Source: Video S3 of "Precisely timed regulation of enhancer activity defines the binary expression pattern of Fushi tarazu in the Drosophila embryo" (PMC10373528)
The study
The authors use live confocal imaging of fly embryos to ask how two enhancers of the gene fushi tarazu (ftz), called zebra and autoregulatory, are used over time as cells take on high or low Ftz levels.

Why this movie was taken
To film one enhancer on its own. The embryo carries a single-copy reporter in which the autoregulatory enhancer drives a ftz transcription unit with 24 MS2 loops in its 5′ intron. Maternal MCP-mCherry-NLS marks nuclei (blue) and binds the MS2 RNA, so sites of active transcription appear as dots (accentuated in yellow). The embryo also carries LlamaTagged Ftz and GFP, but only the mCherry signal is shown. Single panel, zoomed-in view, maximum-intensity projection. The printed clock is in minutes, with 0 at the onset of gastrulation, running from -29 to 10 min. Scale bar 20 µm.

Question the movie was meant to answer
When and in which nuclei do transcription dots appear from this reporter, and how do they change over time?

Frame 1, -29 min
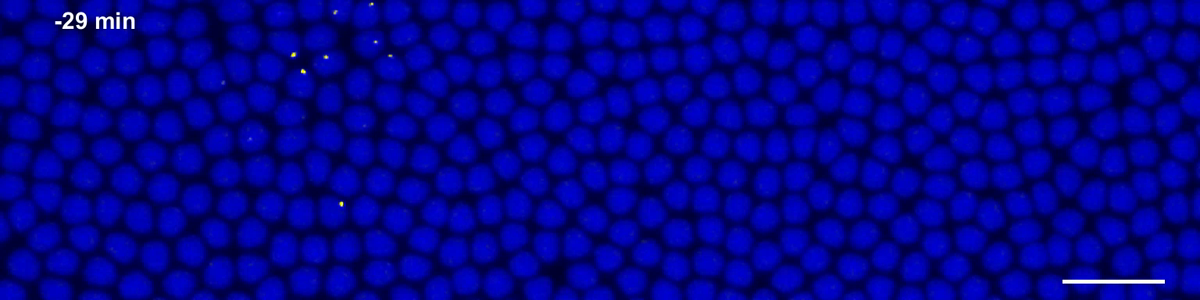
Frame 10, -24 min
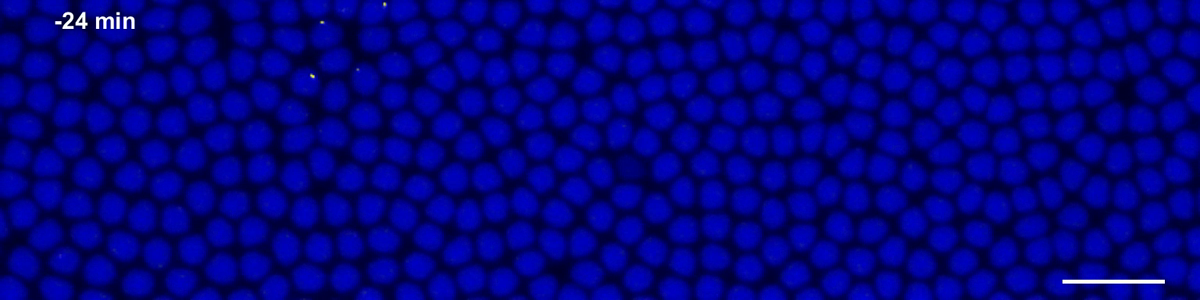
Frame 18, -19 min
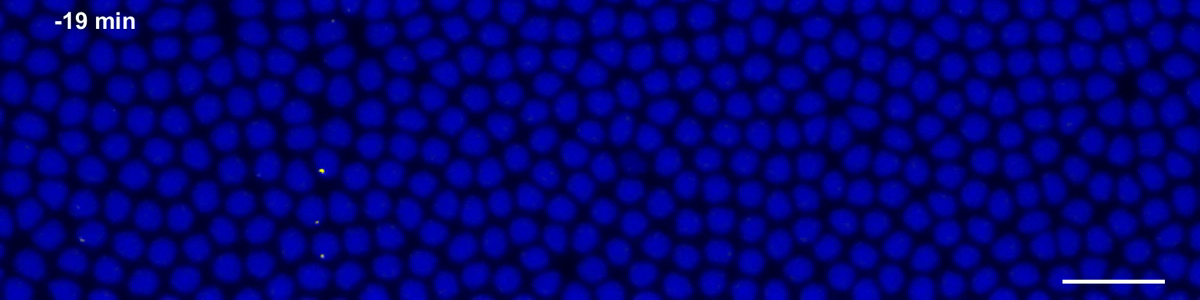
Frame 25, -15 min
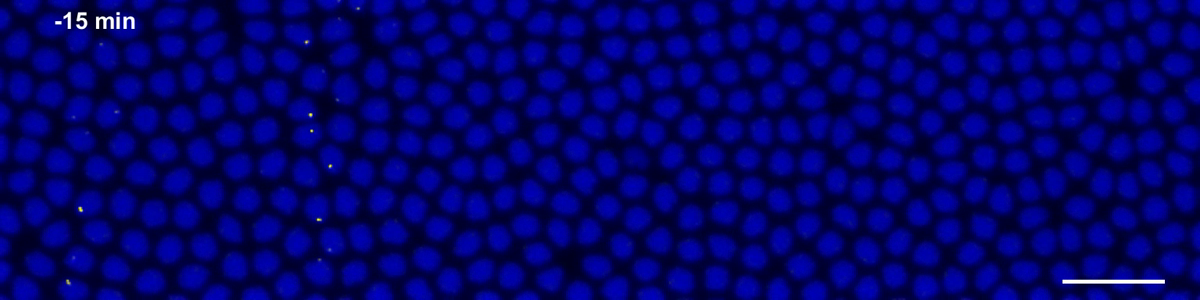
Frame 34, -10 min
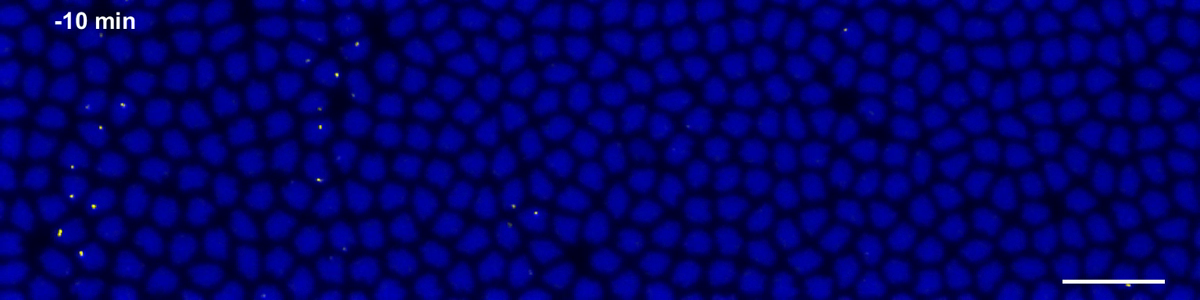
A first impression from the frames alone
Transient early round from an enhancer expected to act late. Seen: about ten loci in one strip are already active when filming starts, the activity fades to a minimum near -21 min, and a second phase follows. Established: this enhancer class responds to Ftz, so firing well before sustained stripes is not its simple expected behaviour. Inference: a Ftz-independent input, such as a nested ftz stripe 2 element, could be released and then withdrawn; near-threshold Ftz is the alternative. The confinement to one stripe favours a stripe-specific input.

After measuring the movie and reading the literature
Late enhancer fires early in stripe two
In one fly embryo, a DNA switch described as acting late was already on in 14 cells in and just behind the second ftz stripe about 29 minutes before gastrulation, dimmed, and then strengthened in a narrower stripe; a known early stripe-2 switch that overlaps it is the likely but untested cause.

What is untested comes first. No ftz mutant, element deletion or second early movie of this reporter exists in the set, so the cause is inferred and the early round rests on one embryo.

The upstream enhancer of fushi tarazu is called autoregulatory because it needs Ftz, and the source paper describes it as rising from about -15 min. Video S3 shows an exception. Of 379 tracked nuclei, 14 fire in the first ten frames and all 14 lie in one band, the second strip from the left, taken as stripe 2 by position. Dots per frame there fall from 8.9 to 3.0 and return to about eight, at every threshold tried. Bleaching is steady and cannot give a dip and return.

The first reader named the wrong strip, and activity never stops. The sharpest change is in width: 5 of 14 early nuclei sit on the right-hand, presumably posterior, flank, against 0 of 24 later ones (p=0.004). Inside the final stripe, early nuclei are mostly reused, 7 of 9. Overall reuse is 7 of 14, no different from other nuclei in the band (p=0.37). This speaks against two separate populations.

The likely cause is ordinary enhancer architecture. The source's own map draws the stripe 2+7 element largely overlapping the distal part of this fragment. The nearest paper opened shows that a 413-bp core cut from the same upstream element starts stripe 2, that its loss delays the stripe, and that loss of its flanks keeps the stripe broad. Early, broad, then trimmed is what the movie shows.

The main rival is Ftz itself. In another embryo, Video S1, early Ftz is highest in a broad band over stripe 2 that narrows the same way. It peaks when the reporter is lowest, but that compares different embryos. Early heat-shock Ftz gave ectopic activity in 0 of 7 embryos, so an early pulse is not sufficient; this does not show that Ftz is unnecessary.

Video S2 starts at -24 min and shows no clear early excess in its first four frames, though stripe 2 later leads the other stripes. The paper quantifies stripes 3 to 5 only and plots sparse early bursts in all three, so early firing of this reporter is not wholly absent elsewhere.

I judge this a real observation in one embryo and a live view of a known principle. What is new is small: the dip, the return and the loss of the posterior flank, seen live. Filming from the start of cycle 14 with the 413-bp core deleted, and in ftz mutants, would decide the cause.

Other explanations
1. Local early Ftz protein, alone or with the nested element (about 20%). FOR: in Video S1, another embryo, the highest early Ftz is a broad band over stripe 2 (109-117 grey levels, about 50-70 mid-trunk) that also narrows from the posterior side. AGAINST: that band peaks at -22 to -20 min, when S3 is at its minimum, though this compares two embryos; early ubiquitous Ftz gave ectopic activation in 0 of 7 embryos (Fig. 5G), which says an early Ftz pulse is not sufficient, not that Ftz is unnecessary. The Ftz band may itself come from the same element.
2. Sparse early leak (about 7%). FOR: early first bursts are plotted in stripes 3, 4 and 5. AGAINST: 14 of 14 here are in one band.
3. One-embryo event, or top-edge focus change (about 8%). FOR: n=1 and 9 of 14 early nuclei near the top edge. AGAINST: neighbours at the same height keep firing.
4. Part of the 1+5 element in the reporter's 3' end: does not predict stripe 2.

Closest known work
PMC12752513 (opened in passages; Development 2025), the nearest: ftz2, a 413-bp core cut out of the upstream element, drives early stripe 2; its deletion delays early stripe 2; flank deletion leaves stripe 2 broad until late. Same: element, stripe, early timing, later refinement. Left as new: in one live embryo, the upstream-fragment reporter shows the early round, a dip to about a third, recovery, and loss of the posterior flank nucleus by nucleus.
PMC8527495 (opened in passages): stripe-specific elements start stripes, seven-stripe elements maintain them; stripes 1 and 5 precede 2 and 3.
PMC10373528, the source (opened).
Pick 1990 and Schroeder 2011: known only through these papers. PMC10428078: not available to open.

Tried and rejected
'Two mostly different sets of nuclei', my earlier wording, was tested and dropped: 7 of 14 refire, p=0.37. 'The same nuclei switch off and on' also fails as a full account: 0 of 5 posterior nuclei refire. Low-threshold detection in S2 was swamped by nuclear texture, about 1,000 peaks per frame; high-threshold counts do find the visible later stripes. Bleaching, splicing and threshold choice were rejected as causes of the dip. Zebra Video S5 is broad early and cannot show this event.

